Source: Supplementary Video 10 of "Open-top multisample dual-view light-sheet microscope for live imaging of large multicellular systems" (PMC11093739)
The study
The authors build a light-sheet microscope that lights a sample from two sides and images it from two opposing sides, with an open top and a multi-chamber holder so that several living samples can be filmed in one experiment. They test it on organoids, Hydra and gastruloids (dense aggregates grown from embryonic stem cells).

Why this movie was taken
It is one of the showcase recordings of different sample types. Four gastruloids are shown side by side, one per panel; no difference in treatment between panels is stated. Magenta is H2B-iRFP, a histone fusion that marks nuclei, shown as a maximum intensity projection along z; grey is transmitted light. Labelled nuclei look sparse, but the paper does not say what fraction of cells carries the marker here. For samples grown in suspension, such as gastruloids, the authors use clear plastic (FEP) chambers with pockets. The printed clock runs from 0 to 24 h 45 min over 100 frames, so about 15 min per frame. Gastruloid age at the start is not given. Scale bar 100 µm.

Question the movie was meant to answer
Can several gastruloids be followed in parallel over many hours, and what happens to the shape of each one and to its labelled nuclei?

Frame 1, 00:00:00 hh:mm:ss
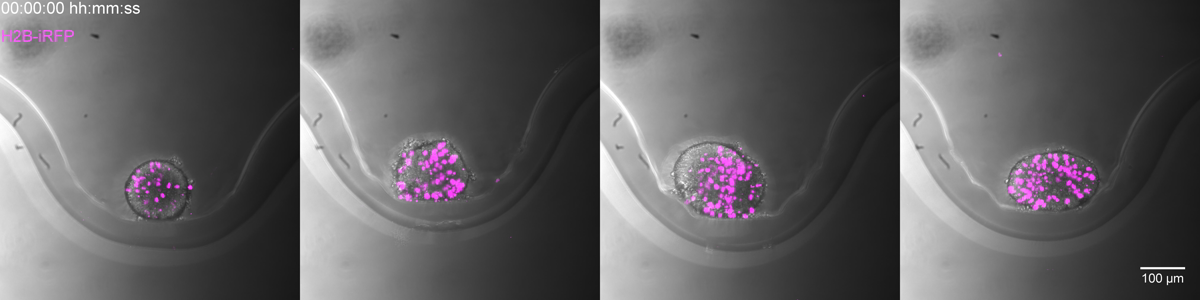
Each gastruloid is a dense ball of embryonic stem cells held together by cell-cell adhesion, with no yolk, placenta or outside tissue to pattern it. In other work on mouse gastruloids, a pulse of Wnt activation helps such aggregates break symmetry: Brachyury-expressing cells gather at one pole, and the aggregate elongates along a head-to-tail-like axis through cell rearrangement and growth. This movie carries no fate marker, so it can only report shape, size and the behaviour of nuclei whose chromatin carries H2B-iRFP.

At the start, the four aggregates are compact but not equivalent. The first is nearly round, about 140 µm across, with few labelled nuclei; the second and third are larger and more densely labelled; the fourth is an ovoid of roughly 200 by 125 µm. That ovoid could be early elongation, or simply how it formed or settled in its pocket. The cells pack tightly behind a smooth boundary, with a few small grains, probably shed cells or debris, on the surface.

Unlabelled tissue lies between the nuclei, so the reporter probably marks only some cells or is expressed unevenly. In the third gastruloid labelled nuclei crowd away from one flank, but without a fate marker this cannot be called an axis.

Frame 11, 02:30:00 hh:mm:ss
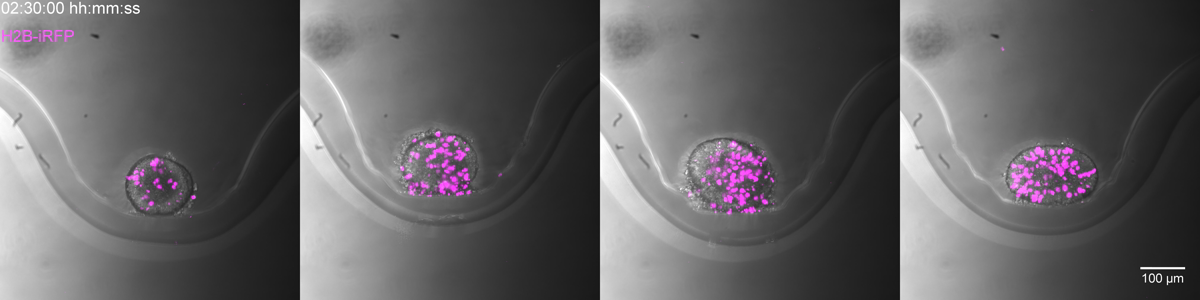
The aggregates are reorganising inside while their overall form holds: over two and a half hours none clearly lengthens or grows. The first stays round, and the fourth remains an ovoid of similar proportions, so its shape gives no evidence yet of active elongation. In all four the pattern of labelled nuclei changes between time points, which fits cells moving past one another in a soft, adhesive tissue. Slow rolling of the whole aggregate could contribute, and the projection cannot separate the two.

The second gastruloid now has a more domed upper contour, probably as cortical tension and adhesion smooth its surface, and its upper flank holds fewer labelled nuclei. In the third, which shifts slightly away from the pocket wall, the nucleus-poor flank persists despite this motion, so mixing has not evened out the labelled cells. Bright grains remain around this flank and are more conspicuous near the wall, probably shed or dying cells, though no death marker confirms it.

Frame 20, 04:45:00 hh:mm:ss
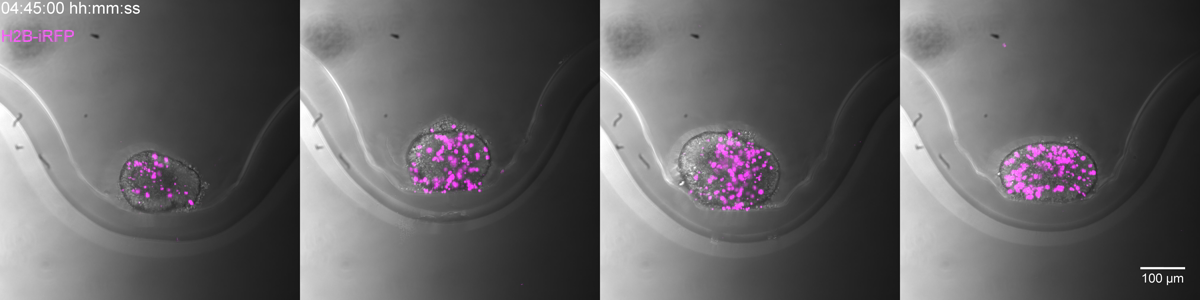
The first gastruloid has broken its round shape. It keeps a nearly circular outline until about 04:00, then bulges on one side within roughly 45 minutes to become an ovoid of about 185 by 135 µm. The new bulge holds few labelled nuclei, so mostly unlabelled cells fill it. If the aggregate is roughly round in cross-section, the old sphere and the new ovoid hold nearly the same volume, so cells probably flowed or rearranged into the bulge without needing to grow. The labelled cluster keeps its arrangement and its flank throughout, and a single labelled nucleus on the rim stays at the edge and ends near the bulge's outer end. That continuity makes real outgrowth more likely than a roll of the whole aggregate, although a partly hidden bulge swinging into view cannot be excluded from a projection.

The third gastruloid rounds up on its label-rich side, and its label-poor flank persists, so labelled and unlabelled cells still do not mix evenly. At its upper margin a few labelled nuclei come to protrude beside surface grains, perhaps cells being extruded. The second gains a smoother rim, with grains gathered into a small cap, consistent with surface tension compacting it while loose cells are left outside. The fourth holds its ovoid form, at most about 10 µm longer.

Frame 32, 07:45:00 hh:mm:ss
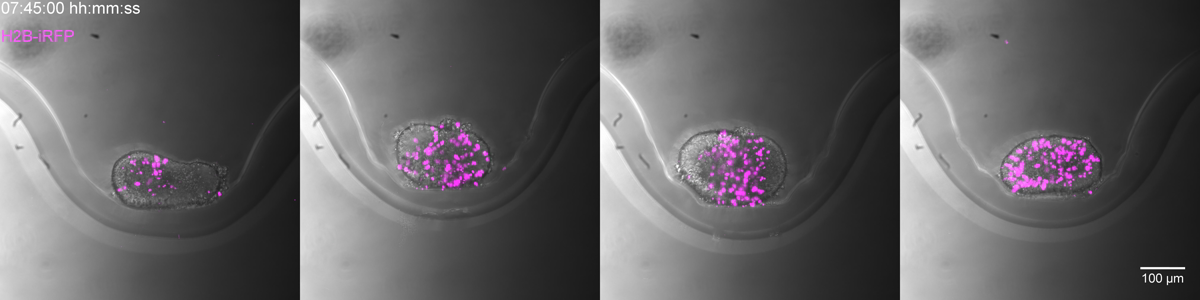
The first gastruloid now has two distinct parts: a rounded lobe holding nearly all its labelled nuclei and a largely unlabelled lobe beside it. A shallow neck separates them for over two hours at a total length near 200 µm. Then, between 07:15 and 07:45, the visible length reaches about 240 µm, plus a cap of loose grains at the tip. Growth cannot act that fast. Because the two-lobed form persists, and one labelled nucleus stays at the far end of the unlabelled lobe as it moves away from the main cluster, the asymmetry is probably real. The final jump may be this lobe swinging further into view, perhaps with some rapid cell flow. Differences in adhesion or tension between the two populations could keep them apart, but without a fate marker neither lobe can be called posterior.

The second gastruloid broadens at 05:45, returns to a dome, then broadens again by 07:45 with a label-poor lobe set off by a notch. Its nuclear pattern also changes sharply around 05:45. Such reversibility favours rocking or tilting over steady elongation, weakening my earlier surface-tension reading of its dome.

The third keeps its label-poor flank, while its labelled band widens and narrows without a lasting trend. The fourth begins to lengthen: it goes from about 220 to 240 µm by 06:15, then slips back to about 230 µm, so a first modest extension is not yet sustained.

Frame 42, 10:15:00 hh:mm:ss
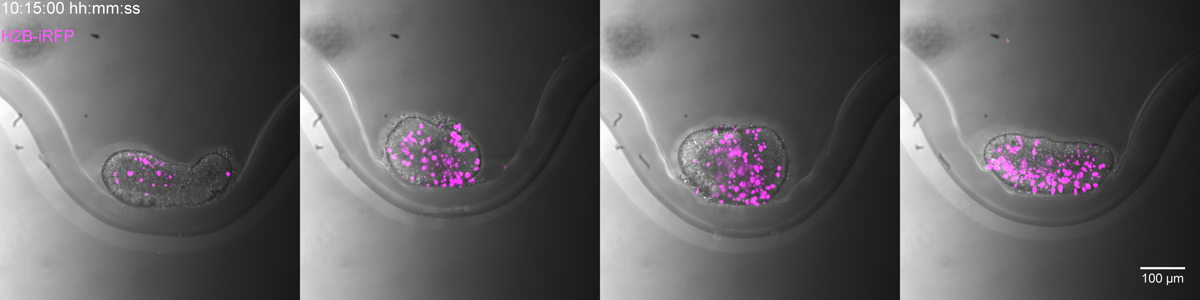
The fourth gastruloid now elongates in a sustained way. It lengthens steadily from about 230 to 275 µm by 09:30 with little change in width, while its cluster of labelled nuclei keeps its place near one end. That continuity argues against simple turning and fits cells rearranging along the long axis, probably with some growth; in other mouse gastruloids, tracked cells show hallmarks of such convergent extension (PMC10866519). One long side becomes concave, lifting away from a bed of granular, probably shed cells. Then, within 15 minutes between 09:45 and 10:00, the concavity flips to the upper side, the arrangement of nuclei changes abruptly, and labelled nuclei crowd the opposite, convex side, so the whole bean-shaped aggregate most likely rolled about its long axis. Its final length, near 295 µm, partly reflects this new view.

The first gastruloid keeps its extended form and reaches nearly 300 µm; its label-poor lobe curls up against a deepening bend, without any abrupt change in its nuclear pattern. This strengthens the case for real elongation. The second again loses and regains its notch. The third keeps a label-poor flank, though its labelled band is looser.

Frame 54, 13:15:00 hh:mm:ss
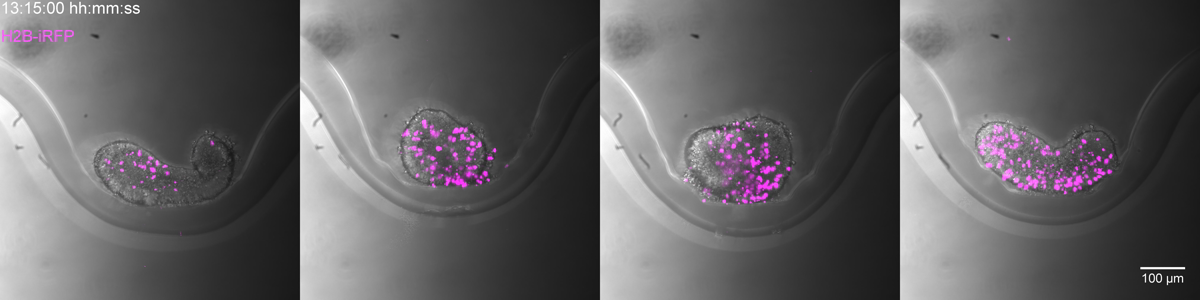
The fourth gastruloid rolls again and shows that it is a bent rod. From 10:15 to 13:00 its inward-curving side deepens only slightly, which is the bending that can be followed directly. Then by 13:15, in one 15-minute step, it presents a broad U, and the arrangement of nuclei changes abruptly, though less than in the earlier roll: a dense labelled cluster now fills one arm, while nuclei still line the convex side. The ends stay about 320 µm apart, and the convex side, which had been clear of the granular bed, drops onto it. Rotation about the long axis that brings an existing bend into view explains this speed better than folding, although some sudden flexing could accompany it. Unequal growth or tension between the two sides could have built the curve, with the pocket wall limiting the ends.

The first gastruloid curls its label-poor lobe into a rounded hook; an isolated labelled nucleus at the lobe's outer end shifts up step by step toward its tip, supporting a true curl. The second loses its notch again and becomes a dome, with labelled nuclei crowding and protruding at one lower flank. The third changes contour repeatedly but does not elongate, and its grainy, label-poor flank persists.

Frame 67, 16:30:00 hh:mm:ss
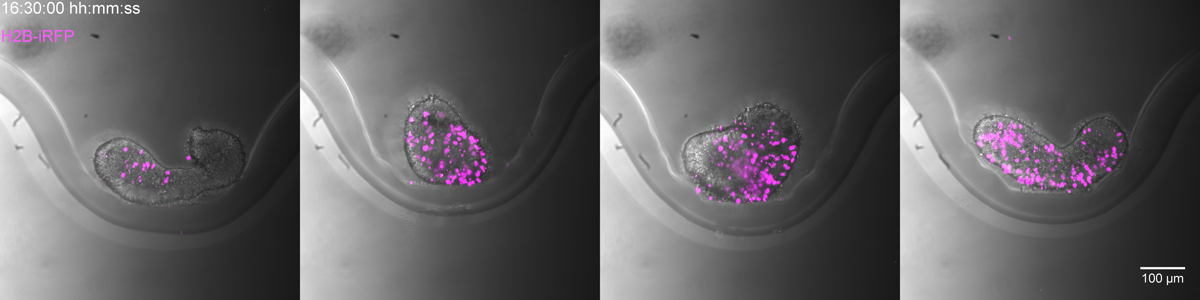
The fourth gastruloid keeps extending while bent: its ends separate from about 320 to 350 µm as it holds a U shape, with labelled nuclei still dense at the same end and along the outer curve. No further abrupt change in the nuclear pattern occurs, so the U is the body's own curve and its extension is not a changing view; growth and cell rearrangement probably lengthen both arms.

The first gastruloid enlarges its label-poor lobe to about 125 µm across. Its isolated labelled nucleus sits on the side facing the bend from 13:45 onward, consistent with further inward curling, though a small roll could also move it. Fewer labelled nuclei are visible in the other lobe, perhaps through dimming, loss or deeper position.

The third gastruloid separates its two tissues in outline. The label-rich side rises about 30 µm into a dark cap that holds few labelled nuclei, with grains along its rim, and from about 14:00 a notch deepens between it and the bright, striated label-poor flank. The change is gradual and the nuclei keep their arrangement, so this is probably real reshaping, with the two populations minimising contact.

The second becomes about 25 µm taller, but narrows into a cone by 15:30 and broadens again, so rocking remains likely.

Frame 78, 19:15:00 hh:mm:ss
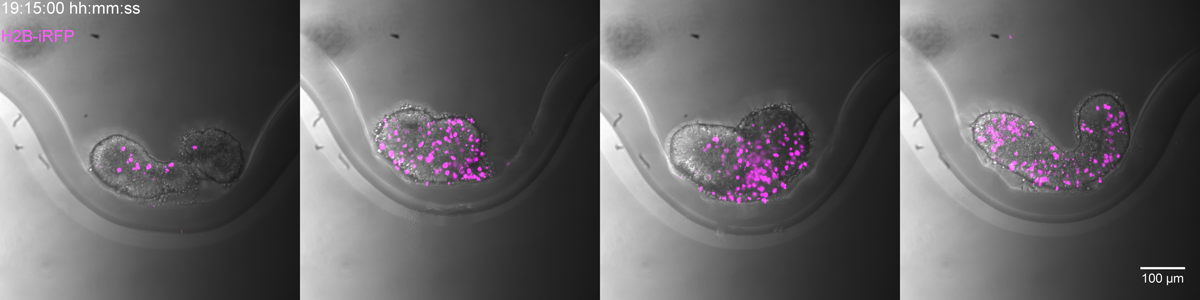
The fourth gastruloid now lengthens mainly through one arm. The arm opposite its densest labelled cluster rises gradually, most clearly after 18:00, gaining about 45 µm in height, while the end-to-end span stays near 355 µm. Labelled nuclei occupy the rising arm and the other cluster stays put, so local elongation and bending fit better than whole-body rolling.

The third narrows until 18:00, then spreads from about 250 to 320 µm by 19:15 as its label-poor flank swells out toward the pocket wall. The notch now divides a pale, distinct label-poor lobe from the label-rich tissue. Spreading this fast suggests turning plus flow rather than growth; differing adhesion or tension could keep the populations apart.

The second tips toward the pocket wall by 17:30, its dark internal patch travelling with its grain-capped pole, direct support for tilting. It then holds a broad, shallowly notched form, although its nuclear pattern shifts again around 19:00. The first stays near 345 µm; its bend tightens briefly and reopens, so curling has not progressed.

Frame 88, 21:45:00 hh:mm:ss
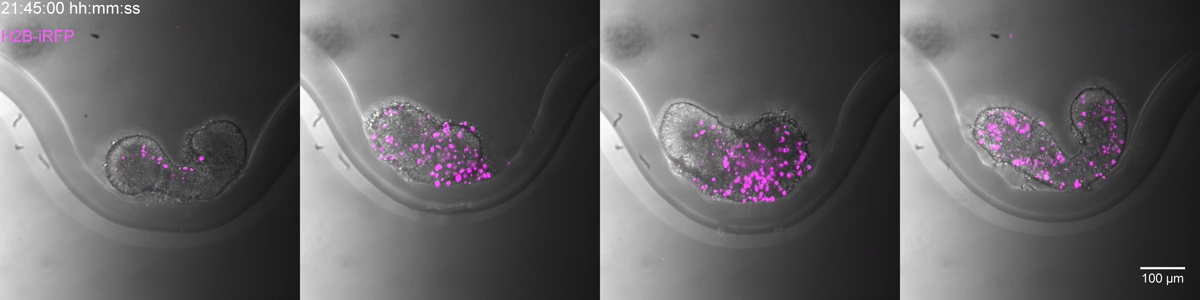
The third gastruloid keeps its two tissues distinct while its form rocks and opens. Its label-poor lobe rises as the label-rich lobe sinks, and the sharp cleft between them becomes a broad valley by about 21:00. A small group of labelled nuclei near the label-poor lobe's upper margin stays with it, so the see-saw is probably mostly tilting, with some spreading. Fine radial striations stand out along this lobe's rim, suggesting elongated cells aligned like a columnar epithelium. That could help explain why the populations stay segregated, but no epithelial marker tests it.

The fourth raises its arm by roughly another 20 µm and thickens it while its span stays near 355 µm, supporting continued local growth and bending.

The first folds to about 300 µm by 19:45, then reopens to about 320 µm as its label-poor lobe lifts. The second loses its notch, then tilts into an oblique ovoid with labelled nuclei concentrated away from its raised, grainy pole; tilting may simply expose that polarity.

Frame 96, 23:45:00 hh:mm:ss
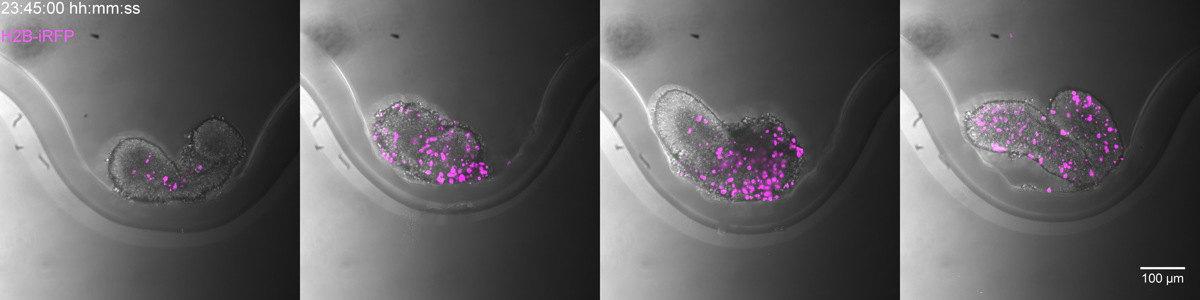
The fourth gastruloid rotates rather than growing into its new shape. Its arm stands upright at 22:00, but by 22:30 the open U has closed, with the arm lying against or across the other, and the nuclear pattern changes at the same time. The other arm lifts clear of the granular bed, leaving shed cells behind. Afterwards labelled nuclei keep similar positions and the span is only slightly longer, near 360 µm. The long, curved body probably became unstable and toppled. A seam remains between the arms, so there is no evidence that they fused. At 23:45 a single labelled nucleus appears on the bed, apart from the body that has lifted away, so the aggregate has probably just shed a labelled cell.

The third gastruloid's label-poor lobe gradually narrows and extends roughly 30 µm upward and outward, while nearby labelled nuclei stay near its base. This favours real elongation over my earlier emphasis on tilting, although the aggregate also shifts slightly. Its striated rim persists, consistent with an ordered, possibly epithelial, outer layer.

The second keeps its oblique, polarised form. The first opens and partly closes its bend without lasting elongation.

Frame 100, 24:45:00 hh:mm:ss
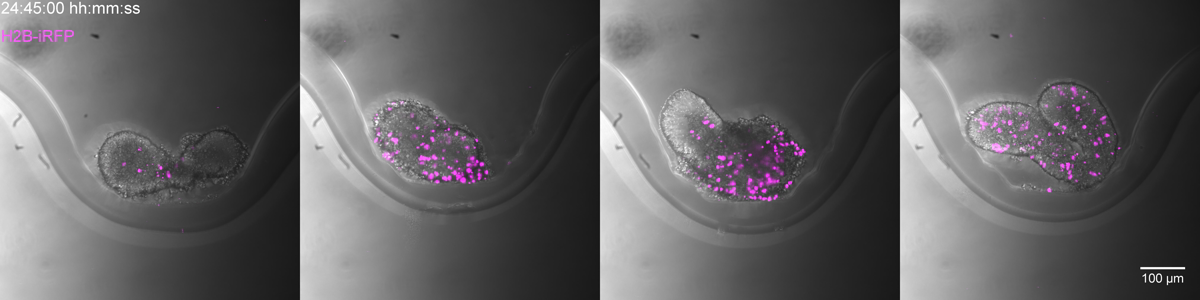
The third gastruloid's label-poor lobe does not keep lengthening. It rises roughly another 10 µm until 24:15, then drops back, narrows and pulls away from the pocket wall between 24:15 and 24:30, losing the blurred cap around its tip. Such an abrupt change fits a slight tilt, so it weakens my earlier preference for elongation over tilting. The striated rim and the few labelled nuclei inside persist, so the lobe remains a distinct tissue. One label in it separates into two spots at 24:00 and into three smaller ones by 24:30, too many for one simple division; overlapping nuclei moving apart or a nucleus breaking up fit better.

The fourth rolls further: its upright arm spreads over the other and rises about 20 µm without lengthening the body. The long seam shortens, leaving the arm's notched outline and a narrow slit near the bend, so whether the arms merely overlap or begin to join cannot be told. The labelled cell it left on the bed stays there. The first lowers its label-poor lobe by about 30 µm, its bend opens so that the lobes lie nearly in line, and its underside lifts off the pocket floor, probably a turn onto its side. The second barely changes.

Overall, sustained elongation is clearest in the fourth and likely in the first. The third segregates a lobe, while the second shows polarity without convincing elongation, so outcomes diverge.

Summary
A gastruloid is an adhesive aggregate of stem cells whose shape depends on growth, cell rearrangement and tension between neighbouring tissues. In other work, Wnt-pulsed mouse gastruloids break symmetry and elongate without outside tissue (PMC5702072). Here, four compact aggregates diverge over 24 h 45 min. The first is nearly round until about 04:00, then pushes out a label-poor bulge at nearly constant estimated volume and is two-lobed by 07:45. It reaches nearly 300 µm by 10:15, curls, and later opens and closes its bend without lasting extension. The fourth starts as an ovoid of about 210 µm, lengthens to about 275 µm by 09:30, and rolls abruptly at 10:00 and again at 13:15, when its U-shaped bend comes fully into view. It extends one arm after 18:00, then topples between 22:00 and 22:45, its arms overlapping, and leaves a labelled cell behind by 23:45. The third keeps a label-poor flank from the start; a notch sets it off from the label-rich tissue by 16:30, and it is a distinct lobe by 19:15. The second changes contour reversibly, probably by rocking, and ends as an oblique ovoid with labelled nuclei away from its grainy pole.

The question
The movie clearly shows that several gastruloids can be followed in parallel: all four stay in their pockets and remain visible from 00:00 to 24:45. It answers the shape question partly. Sustained elongation is clearest in the fourth (00:00, 07:45, 09:30, 21:45) and likely in the first (00:00 to 13:15). The third segregates a lobe (21:45, 24:45), and the second does not convincingly elongate. For nuclei, visible labelled spots rise by roughly 40 to 50% in the second, third and fourth and fall by about half in the first, but the fourth's count jumps partly when it rolls. Fifteen-minute intervals and z-projection prevent reliable tracking of most cells, divisions or deaths. Abrupt breaks in the nuclear pattern identify the fourth's rolls, but slower turning still confounds shape and position. Without a fate marker, no end can be called anterior or posterior.

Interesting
1. Labelled and unlabelled cells stay apart in the first and third gastruloids. They could differ in adhesion or tension, descend from separate patches, or switch the reporter off in one fate. In other gastruloids, E-cadherin-positive islands sort from E-cadherin-negative cells and flow to the tip (PMC9033300). I am confident of the uneven pattern, not its cause. Adding a second ubiquitous nuclear marker, with Brachyury and cadherin staining, would separate these.

2. The third's label-poor lobe develops a radially striated rim, prominent at 21:45. This could be a columnar epithelium, which might help hold the boundary; confidence is low to moderate. Staining for laminin, ZO-1 and aPKC would test it, alongside a membrane reporter.

3. Label is lost unequally. The first loses about half its visible nuclei, mostly after 15:00. The fourth keeps its number, but after about 17:30 its spots shrink and dim and its total signal falls by roughly 40%. The third gains spots of unchanged size, as divisions that keep the reporter on would give. Silencing, dilution through division, cell loss, depth and bleaching could each contribute; bleaching alone should have dimmed the third too. I am fairly sure of the difference, unsure of its cause. Tracking nuclei in the original z-stacks with a caspase reporter and a constitutive nuclear marker would distinguish these.

